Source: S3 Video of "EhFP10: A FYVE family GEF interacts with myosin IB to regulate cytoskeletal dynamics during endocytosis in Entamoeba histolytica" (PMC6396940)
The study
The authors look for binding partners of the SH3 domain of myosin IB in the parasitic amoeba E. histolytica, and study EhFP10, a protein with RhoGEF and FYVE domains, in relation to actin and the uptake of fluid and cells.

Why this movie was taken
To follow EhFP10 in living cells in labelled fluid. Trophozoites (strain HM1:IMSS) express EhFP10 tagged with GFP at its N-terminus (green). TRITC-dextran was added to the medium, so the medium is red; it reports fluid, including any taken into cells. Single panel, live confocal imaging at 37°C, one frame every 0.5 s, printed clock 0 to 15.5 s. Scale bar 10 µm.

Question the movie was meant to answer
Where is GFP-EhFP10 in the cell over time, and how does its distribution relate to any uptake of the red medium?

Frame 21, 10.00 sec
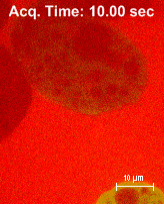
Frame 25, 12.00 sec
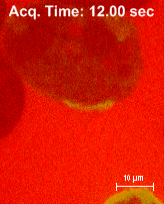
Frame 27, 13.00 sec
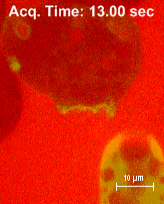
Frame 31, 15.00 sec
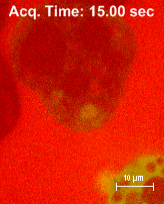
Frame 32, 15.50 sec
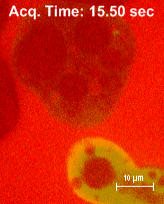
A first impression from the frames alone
The EhFP10 patch appears on smooth convex cortex before folding, and its borders become the cup lips. Seen: a smooth labelled arc appears by frame 24 and widens by frame 25 while the edge is still convex. Lips then rise at its two ends (frames 26-28), and the labelled stretch between them becomes the bed. The earlier crescent behaves alike: bright corners in frame 5, lips in frames 9-12. Established: in Dictyostelium a PIP3/Ras patch is proposed to template cups, with actin drivers at its rim. Inference: an EhFP10-marked patch may set a cup's footprint in Entamoeba before protrusion, with its border specifying where lips grow. Unlike a rim-only factor, EhFP10 fills both base and lips. The lead over folding is only about 0.5-1 s, and folds outside the section could start earlier.

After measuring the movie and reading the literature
Protein band precedes the amoeba's drinking cups
In two filmed cells of a parasitic amoeba, a band of the protein EhFP10 spread along a smooth stretch of the cell edge about a second before that stretch folded into a fluid-swallowing cup, with lips usually near the ends of the band, although one band faded without a visible cup.

What cannot be answered comes first. These movies hold no live actin, no lipid marker, no 3D and no loss of EhFP10, so they cannot show that the protein directs anything. They can show order and place, in two cells.

Order holds in 4 of 4 cups whose beginning is visible. In the late event the edge is unlabelled until 11.0 s. A thin arc appears at 11.5 s on smooth, outward-bowed membrane and lengthens from 4.3 to 14.7, 17.8 and 21.4 µm in the next three frames. Curvature is at noise level at 11.5 s, one shallow dent exists at 12.0 s, and lips stand at 12.5-13.0 s. The lead is thus one frame at most over the first dent and 1.0-1.5 s over the lips. In S1, filmed five times faster, a patch grows to 7.4 µm while staying straight for 0.7 s, and the first lip follows onset by 0.8-1.0 s.

Place is weaker. Late-patch ends predict lip peaks within 1.4 µm, but this is one event (p about 0.02 under a loose null). The S1 top cup agrees by eye, with an imprecise drift-corrected match of about 2-3 µm. The early crescent goes against the first reader's account: it divides, and one lip of the second cup rises at the split, not at an original end.

Other measurements also cut against a fixed footprint. The arc keeps growing as it folds. Of 22 detections of sharp dents on the cell edge, 7 were unlabelled, near contacts and the neck beside cup 2. One of four patches, on the right edge in S1, brightened and faded without an in-plane fold. S2 cannot test the idea.

The source paper already reports the core: EhFP10 enriches at sites, spreads along the membrane, divides and gives two cups, and is called an early recruit; Figs 4A and 5A arrow these patches. What I did not find there is the lead time, the widths, the end-to-lip relation or a patch that fades. Outside the paper, growth from small origins, splitting, lips bounding the domain and failed domains are known for PIP3/Ras in Dictyostelium.

EhFP10 may simply follow early actin. It binds actin, and fixed cells at initiation show actin on the same smooth edge. Filming both proteins in volumes, with and without latrunculin, would decide.

Verdict: a real order of events, largely published, a new case of a known kind; the guiding role is unproven.

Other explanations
1. EhFP10 reports early cortical F-actin (about 0.5; compatible with the description). For: its C-terminus binds and bundles actin (KD about 87 nM); Fig 6B fixed cells at 'initiation' show actin on the same smooth edge; in Dictyostelium 11 of 11 simple domains began at an existing F-actin focus. Against: no direct evidence; live actin timing is missing.
2. The fold began outside the section (about 0.15). For: single plane, dent already in frame 25. Against: a thin, sharp, widening line precedes the fold in both movies.
3. Existing curvature places the patch (about 0.1). For: the late patch starts near the blunt apex at x about 90 left by the last cup (0.40 per µm in frame 20). Against: curvature had flattened to about 0.2 by then.
4. Lip-border match is trivial or chance (about 0.3). For: one measured event, p=0.024; label covers whatever later folds; one cup-2 lip is off the original border; the arc grows while folding. Against: late borders were measured before the lips stood up.
5. Noise, bleaching or display artefact (<0.03). Against: checks.

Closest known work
PMC6396940 (source, opened): same protein, enrichment, spread, division and then cups. Left as new: timing, patch widths, end-to-lip mapping, and one patch without a cup.

PMC7614961 (opened, passages; nearest outside the source): Dictyostelium PIP3 domains grow from small origins, reach almost to the lip, stall, close, or fade without closing; 11 of 11 simple domains began at an F-actin focus. Same behaviour; differs in organism, marker and 3D data.

PMC5154761 (opened, passages): PIP3/Ras/Rac patch as a cup template with SCAR/WAVE at the rim; SCAR puncta already flank the smallest patch; new cups mostly split from old ones; patches survive latrunculin. Differs as above.

PMC9173640 (opened, passages): Entamoeba EhGEF2/EhRho5 in macropinocytosis, EhGEF2 at tips; no pre-fold patch in the passages read.

PMC11560011 (opened, passages): EhRacM is not enriched on early cups.

PMC9122207 (opened, passages): EhPTEN1 at phagocytic-cup edges; no pre-fold patch in the passages read.

PMC7616836, PMC7416115: search results only, not opened.

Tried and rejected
- Noise, bleaching, repeated frames or display scaling as the cause.
- 'Edge wholly smooth in frame 25': a shallow dent is already there.
- 'The earlier crescent behaves alike': it divides into two cups.
- 'The first patch fixes the final footprint': arcs grow while folding.
- 'All sharp dents are labelled': 7 of 22 detections are not.
- S1 outline tracing: script failed, smoothed contour too noisy.
- S2 as a lead-time test: prey engaged from frame 1.
- Seven of ten literature searches used; none of the titles and openings returned states the border-to-lip rule in Entamoeba. Full text of most hits was not read.

